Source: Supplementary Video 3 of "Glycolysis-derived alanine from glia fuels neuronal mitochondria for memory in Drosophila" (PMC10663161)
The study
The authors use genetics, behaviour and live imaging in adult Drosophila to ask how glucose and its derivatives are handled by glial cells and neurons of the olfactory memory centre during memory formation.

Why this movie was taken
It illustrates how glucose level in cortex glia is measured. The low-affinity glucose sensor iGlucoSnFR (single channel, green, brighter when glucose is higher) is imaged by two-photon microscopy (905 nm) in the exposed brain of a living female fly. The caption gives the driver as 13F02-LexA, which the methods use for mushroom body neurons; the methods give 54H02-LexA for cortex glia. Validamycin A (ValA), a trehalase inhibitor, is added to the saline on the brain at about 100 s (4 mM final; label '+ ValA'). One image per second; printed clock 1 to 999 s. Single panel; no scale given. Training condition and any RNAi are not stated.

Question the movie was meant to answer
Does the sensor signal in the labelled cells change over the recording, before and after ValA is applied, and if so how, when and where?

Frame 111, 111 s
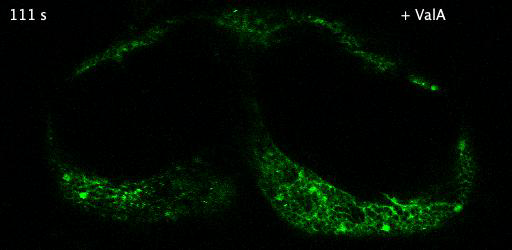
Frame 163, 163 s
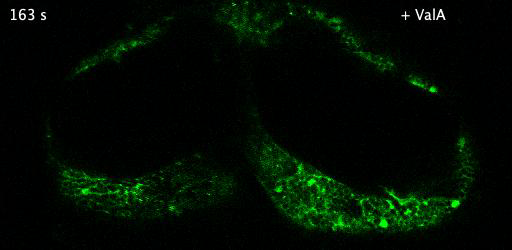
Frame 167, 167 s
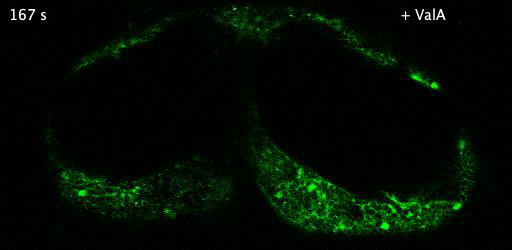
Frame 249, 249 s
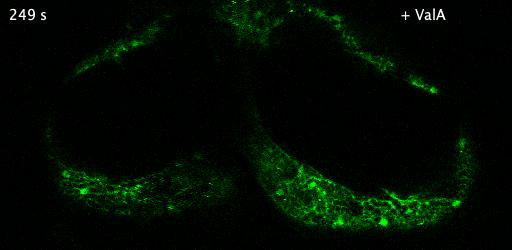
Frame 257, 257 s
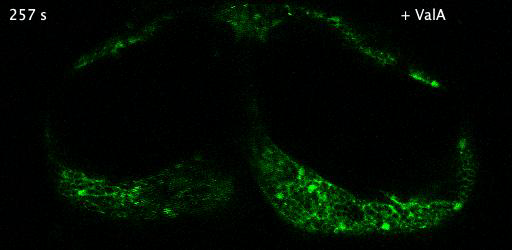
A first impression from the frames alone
The glial glucose signal falls slowly and almost linearly after trehalase block, without an early fast drop and without emptying. From the notes, the signal is level at 130 to 165 s, then falls about 2 to 3% per minute to about two-thirds, nearly in parallel in most regions, with a brief pause at about 390 to 460 s. The contact sheets agree: the mesh dims but the same sheaths persist. If ValA cut off the main supply to a small, fast-turning pool, I would expect a steeper, curved fall towards a new level. A near-linear drift suggests a buffered pool (residual trehalase, slow use, another sugar source), slow ValA entry, or bleaching. The pre-drug record cannot settle this: about 85 s at the same rate would lose only 3 to 4%, close to the roughly 3% baseline variation. The flat baseline is therefore weaker evidence against bleaching than it looks.

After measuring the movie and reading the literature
Slow glial glucose fall, already plotted by authors
In one fly, after the sugar-splitting enzyme trehalase is blocked, the glucose signal in the cortex glia sinks slowly over about twelve minutes and may be levelling off at the end, a time course the authors already plot and use as their zero-glucose reference.

Two needed tests cannot be run: no movie shows these glia without the drug, and no second colour corrects for bleaching. The cause of the fall in this one fly is therefore inferred.

Cortex glia wrap neuronal cell bodies and are thought to pass sugar to them. Here their glucose is followed after validamycin A blocks trehalase. The first reader saw a slow, nearly straight fall, without an early drop or emptying, and suggested a buffered pool, slow drug entry or bleaching.

The slow fall is real in the pixels: 53 of 62 tiles fall at 165-385 s, 58 of 62 at 460-770 s, and none rises. Signal stays level for about 80 s after injection, then declines to two-thirds, at -3.8±0.2 and later -2.4±0.1 %/min. Focus is not the main cause: 33 tiles whose plane held reach 0.73 and the 29 others 0.74. Focus still matters, because the plane jumps at injection, regions fall at unequal rates, and before the drug 33 tiles rise and 20 fall. This fly's baseline is a poor bleaching control, as the reader warned.

'Linear to the end' is not supported. A curve fits better than a line, and 47 of 62 tiles are flat in the last 100 s. That levelling is itself weak: 11 tiles still fall, windows just before fall at -2.4 %/min, and the fitted floor lies well below the observed end.

The source paper already shows the result. Extended Data Fig. 9c cites this video and plots the same course in groups of flies. Methods take the last 150 s as the fully unbound sensor and use it as internal zero. The movie's baseline-to-end ratio, 1.49, lies between my readings of the two non-RNAi groups, about 1.35 and 1.56. On the authors' reading, 'two-thirds remaining' is the glow of empty sensor, not retained glucose. Because their traces are normalised to that end, their convergence does not independently prove it.

Bleaching as a component is not excluded; Venus in Video 1 dims without this drug. It is unlikely to be the main cause, since the non-RNAi group baselines are flat and the baseline-to-floor ratio depends on training. In the single neuronal movie the two FRET colours move in opposite directions, so the drug lowers glucose over minutes there, in other cells and with another sensor.

Why the fall is slow is untested: constant-rate use, drug entry, residual enzyme and stored sugar all fit, and a straight fall is not evidence for a buffer. This is an ordinary, already plotted property of the assay.

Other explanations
1. Bleaching as main cause, about 12%. For: smooth, widespread, single channel; no control; Video 1 Venus falls. Against: last 100 s +0.3±0.7 %/min where continued exponential loss predicts about -1.6 (about 2.5 s.e., weakened by the -2.4 windows just before); flat group baselines and a baseline/floor ratio that differs with training, P=0.006. Neuronal YFP was stable at 500-990 s (-0.26±0.20 %/min), but at another wavelength and with another sensor. A bleaching component is not excluded.

2. Focus drift as main cause, about 7% (lowered after the tile test). For: plane change, bright pixels losing most. Against: 33 plane-stable tiles fall as much as the 29 others.

3. Glia keep a large pool (buffer or other sugar), about 8%. For: levelling is not secure and the floor is uncalibrated. Against: group traces converge on a common low end, but they are normalised to it, so convergence is partly built in.

4. pH or other non-glucose effect, about 3%, untested; cpGFP sensors are pH-sensitive.

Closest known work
Nearest: PMC10663161 (source, opened). Same sensor, cells, drug and fall, plotted in Extended Data Fig. 9c. Left as new: nothing substantial; only the remark that in this one movie the end is still falling in part of the floor window. Its reference 21, cited for the method, was not found by title search and not read.
PMC12609159 (opened): iGlucoSnFR1 reported glucose changes in Drosophila brain explants and falls after transport block in a cell line; no trehalase block in glia.
PMC10562930 (opened): cites Volkenhoff 2018 on glucose delivery in the fly brain; no match on trehalose.
PMC8885408 (opened): no match for validamycin or glucose sensor.

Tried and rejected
- 'Glia empty later than neurons': Video 2 is 95% down at 437 s, this movie at about 869 s, but these are different flies and sensors (1 each); group traces by eye reach the end about 450-720 s after drug in neurons and about 600 s in spaced glia.
- Biological pause at 390-460 s: -0.1±0.8 %/min, one event amid window scatter.
- Linear fall with a sharp end: fits worse than exponential plus floor.
- This fly's baseline as bleaching control: 33 tiles rise, 20 fall.
- Focus drift as main cause: plane-stable and unstable tiles fall alike.
- Regional differences as biology: regional ratios also change abruptly at injection, so focus is sufficient.

